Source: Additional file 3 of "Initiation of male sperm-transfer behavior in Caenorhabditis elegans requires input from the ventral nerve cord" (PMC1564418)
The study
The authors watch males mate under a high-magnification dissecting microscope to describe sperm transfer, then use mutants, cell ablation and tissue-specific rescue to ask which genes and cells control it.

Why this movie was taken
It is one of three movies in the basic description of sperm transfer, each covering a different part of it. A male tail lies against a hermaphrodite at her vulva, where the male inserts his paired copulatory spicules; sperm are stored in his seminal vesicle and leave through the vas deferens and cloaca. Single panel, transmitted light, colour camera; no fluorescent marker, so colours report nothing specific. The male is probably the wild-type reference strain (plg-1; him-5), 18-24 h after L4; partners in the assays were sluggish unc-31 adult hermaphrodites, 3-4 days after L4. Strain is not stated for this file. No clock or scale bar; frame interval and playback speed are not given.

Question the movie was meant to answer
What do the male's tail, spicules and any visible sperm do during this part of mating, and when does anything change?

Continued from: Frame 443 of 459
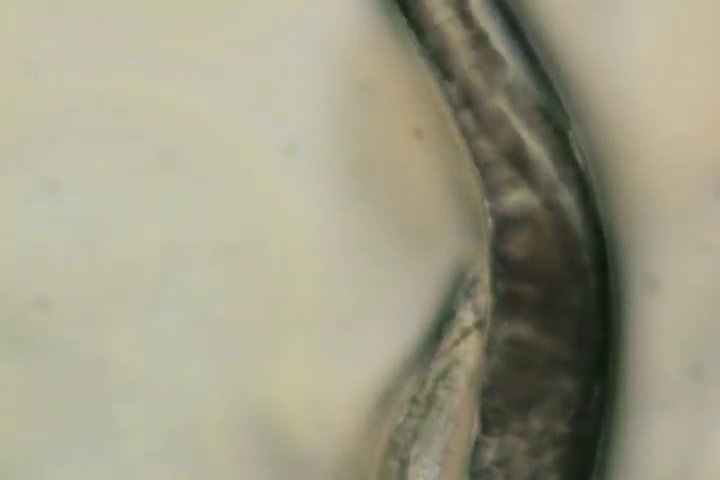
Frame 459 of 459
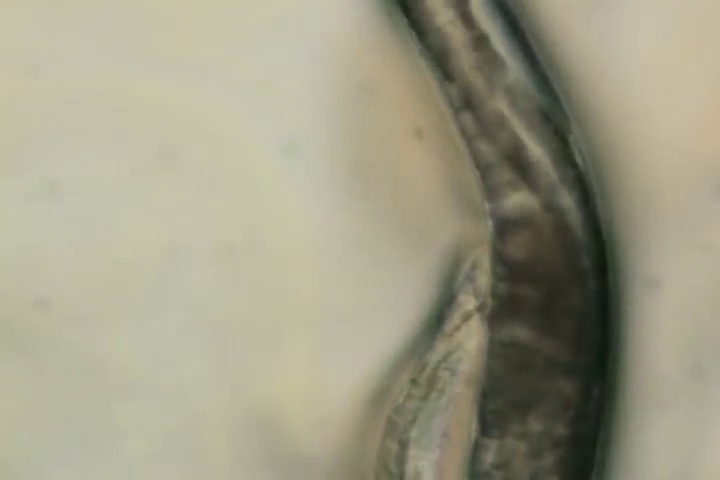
The male resumes sliding his tail backward along his partner's flank, steadily and without back-and-forth thrusts, by a little over a tenth of her body width. The background stays in place, and her pale gap and the transverse marks in her intestine shift only slightly, the opposite way, so nearly all of this is his own movement. Body-wall muscle activity farther forward in him probably pushes the tail along.

The oblique dark line, probably the withdrawn spicules, travels with the tail at much the same angle. It still ends at her body wall but now meets it nearer the gap. Spicules lodged through the vulva should resist such a slip, so this is tail contact after disengagement, perhaps with light prodding. In other work, males also back along the partner with the tail pressed to her while searching for the vulva (PMC2715377); the posture fits that, but the movie does not show whether he is searching.

No vulval opening can be identified at the contact, and no bulge or granules run toward his tail tip. The movie therefore ends with tail contact maintained away from the original site, and sperm transfer undetected.

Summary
In other work, SPC motor neurons drive protractor muscles that push the spicules through the vulva; sperm then pass through the vas deferens and cloaca. Here the male is seen ending that hold. In frames 1 to about 128 his tail sits at one site and a dark line, probably the spicules, crosses the hermaphrodite's body wall at right angles. Between about frames 130 and 145 the stretch inside her disappears while an oblique, forked line lengthens inside his tail, so the spicules probably withdraw. The tail nevertheless stays on the same site until about frame 300, as both worms slide together along her axis; over the whole period to frame 300 she moves about one and a half of her body widths, slowly at first. His arch flattens and then counter-bends.

From about frame 302 her body slows and then stops while he continues backward, slipping past the vulval site. The slip speeds up just before frame 376, continues during the field movement of 376-388, and creeps on to the end. Followed step by step it totals about one and a third of her body widths. The distance to the pale gap in her body shrinks by somewhat more, partly because her body has bent.

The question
The movie answers it for the tail and spicules. The order is inserted spicules, withdrawal at about frames 130-145, continued tail contact at the vulval region to about frame 300, then a backward slide with contact kept. A refocus at frame 130 hides the exact moment of withdrawal, but focus before and after is comparable, so the loss of the line is probably real; a tilt of the tail could contribute. For sperm it gives no positive answer. None are recognised in either animal, the seminal vesicle is not in view, and no movement of material toward the cloaca is found in his pale band from frame 1 to 299. In Additional file 2 such movement can be followed. This fits a male whose sperm flow has already ended, or one that never released sperm in view; the frames cannot separate these. Real timing is unavailable.

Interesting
First, withdrawal and departure are separate steps. The tail stays on the site for some 150 frames without a visible spicule anchor and is carried with her, so ventral apposition alone can probably hold the pair. Confidence is good for the order, lower for the cause. Calcium imaging of protractor, retractor and ventral tail muscles across withdrawal could test it.

Second, he leaves by sliding backward without losing contact. This could be a resumed vulva search or simply continued backward drive once nothing resists it. In other work, males show a refractory period of several minutes after copulation (PMC4103683), so renewed searching straight after a successful transfer would be unexpected. Whole-body tracking with labelled sperm would show whether such slides follow transfer or failure.

Third, his more anterior body bends and counter-bends while the tail first holds its site and then slides, suggesting that posture and tail apposition are controlled partly independently. Confidence is moderate for the movement and low for separate control, because his front half is unseen. Local optogenetic silencing of muscle ahead of the tail could test whether contact survives.

